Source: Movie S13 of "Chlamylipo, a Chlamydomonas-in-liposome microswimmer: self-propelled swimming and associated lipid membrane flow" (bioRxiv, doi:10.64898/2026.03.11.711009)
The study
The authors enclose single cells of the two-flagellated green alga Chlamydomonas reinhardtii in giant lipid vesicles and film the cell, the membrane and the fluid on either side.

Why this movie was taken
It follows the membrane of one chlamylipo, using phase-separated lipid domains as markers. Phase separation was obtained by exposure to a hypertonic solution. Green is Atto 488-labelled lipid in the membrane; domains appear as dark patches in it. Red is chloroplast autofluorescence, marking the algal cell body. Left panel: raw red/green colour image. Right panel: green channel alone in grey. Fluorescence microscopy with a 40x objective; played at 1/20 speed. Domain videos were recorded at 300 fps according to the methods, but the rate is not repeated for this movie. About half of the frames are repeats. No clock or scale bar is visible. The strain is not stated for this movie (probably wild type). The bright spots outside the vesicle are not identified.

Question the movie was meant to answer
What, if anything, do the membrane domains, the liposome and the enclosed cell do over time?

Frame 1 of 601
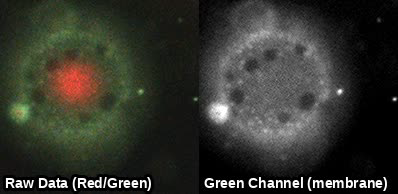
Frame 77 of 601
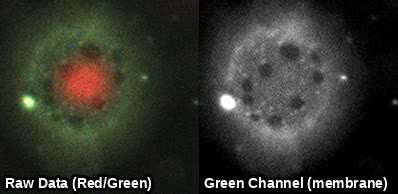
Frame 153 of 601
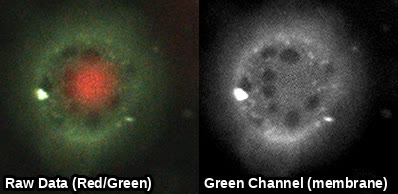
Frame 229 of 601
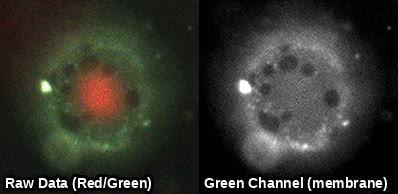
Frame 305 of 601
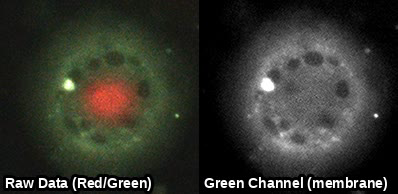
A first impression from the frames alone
Membrane circulation reverses periodically, about every six strokes, instead of running steadily. Seen: domains circulate one way and then the other. The broad domain alone shows it: it lies on its flank near frames 375, 440, 520 and 583 and over the chloroplast near 412, 481 and 549, a period of about 65-68 frames, or about 12 rocking strokes. Established: the stroke itself is far faster, and free cells roll slowly while swimming. Inference: a confined cell may turn its flagellar plane, so that the flow pattern recurs every half roll. If the movie lasts about 2 s, that means a roll slightly above 2 Hz, a little faster than the 1-2 Hz cited for free cells. Alternatives are swivelling of the cell back and forth, or a small frequency mismatch between the two flagella that drifts through one cycle in about 12 strokes. The regular reversal is the least expected feature of the movie and would turn the membrane into a readout of cell orientation.

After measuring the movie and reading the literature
Membrane flow reverses twice per cell roll
Patches on a lipid bubble swing forwards and backwards about every twelve flagellar strokes, most likely because the swimming alga inside slowly rolls and carries its flow pattern around the membrane, as the authors already report.

What is untested comes first: no vesicle with labelled flagella, one flagellum or a roll defect was available, so the cause is inferred from two vesicles.

An alga beating its flagella inside a lipid vesicle drags the membrane with it. The first reader saw that dark domains in Movie S13 swing one way and then the other, and suggested a slow roll of the cell. The swing is real. With drift removed, the flow reverses in a regular cycle of about 65 file frames, nine times in the movie. Tracking the broad domain gives 69 frames and nearly the listed turning points. The cell body rocks about 12 times per cycle.

The proposed cause holds in 2 of 2 vesicles with domains. In S12 the cell body orbits 4.5-4.7 times while the flow cycles 9.0-9.2 times. In S13 the orientation of the chloroplast image turns over at 4-5 cycles per movie, half the flow rate, although the centroid and the stroke envelope show no significant roll. The flow phase advances across the face of the vesicle, always in the same direction, with slope 1.7-1.8 in S13 and 2.2 in S12. Synthetic vesicles give about 2 for two jets carried round by a roll, 0.7-0.8 for a single lobe and 0 for swivelling. Beating between mismatched flagella should modulate the stroke at the flow rate, and no significant modulation was found.

This is not new. The authors report domains moving quickly backwards and slowly forwards at about 4 Hz, a 2.2 Hz cell rotation, and explain the doubling by the flagellar plane passing twice per rotation. They plot the four-vortex field, the matching bead flow and this vesicle's back-and-forth domains. Domains without a cell stay still. The published version says the same.

One small point remains. Fig. 5d panels spaced by 50 ms match S12 frames spaced by about 15, eight of eight by eye. S12 therefore lasts 2 s, not the 1 s implied by its caption, and Fig. 5's 2.2 Hz is right. Fig. S3 labels S13 as 1 s, which would give a 9 Hz reversal and a 110 Hz stroke. Because S12 and S13 have the same rates per file frame, S13 probably also lasts 2 s, as the first reader assumed, with a reversal near 4.6 Hz. That is inferred; raw time stamps would settle it. It affects labels in Figs S3 and S4, not the mechanism or the Fig. 5 speeds.

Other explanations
1. Swivelling back and forth: predicts a standing pattern, slope about 0 (synthetic -0.06 to 0.02). Observed 1.7-1.8 with the same sign in both halves of S13. About 2%.
2. Frequency mismatch or slips of the flagella: predicts stroke-envelope modulation at the flow frequency; none significant in the 8-10 band (p = 0.39 and 0.13). Slips are described as stochastic (PMC3973360). It does not predict the 2:1 ratio. About 2%.
3. Onefold precession: predicts 1:1 with the orbit and slope 0.7-0.8 by synthetic test; observed 2:1 and 1.7-2.2. The paper notes precession, which may add irregularity. About 2%. Cell size, red intensity and axial position do carry 8-10 band power (p = 0.005, 0.006, 0.017); this may be domains crossing in front of the cell, or half-roll motion of the body, and does not separate the rivals.
4. Drift, repeats or aliasing: under 1%.

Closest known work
Nearest: PMC13333194 (passages read), the published version of the source; same 2.2 Hz roll, about 4 Hz reversal and half-roll explanation. Left as new: only the S13 numbers and a twofold label mismatch.
PMC7617974 (passages read): free cells roll at 1-2 Hz from nonplanar beating; no vesicle.
PMC3973360 (passages read): slips and single-flagellum rates of 57, 80 and 63 Hz in one cell; bears on rival 2 and on plausible beat rates.
PMC12931262 and PMC9407364 (abstracts only): rotating particle or bacteria in vesicles; no half-roll reversal in the abstract.

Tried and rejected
S13 centroid and stroke envelope as roll readouts: not significant. S5 stroke-energy envelope: mixed peaks, though its raw spectrum has a line at 0.015 per decoded frame and matching sidebands. S12 axis at 0 degrees: axial amplitude falls near zero at the midline, slope 2.63 not usable. S13 slope depends on the chosen axis: 1.57-1.90 for +/-40 degrees, 1.53 at 90 degrees, where amplitude is low at places. The 90-degree lag between flow modes is no evidence, being built into SVD. S8 stroke is 79 Hz on its stated 1 s clock and S11 shows weak 38 and 53 Hz peaks (converted by hand), so movies do not share one beat rate.

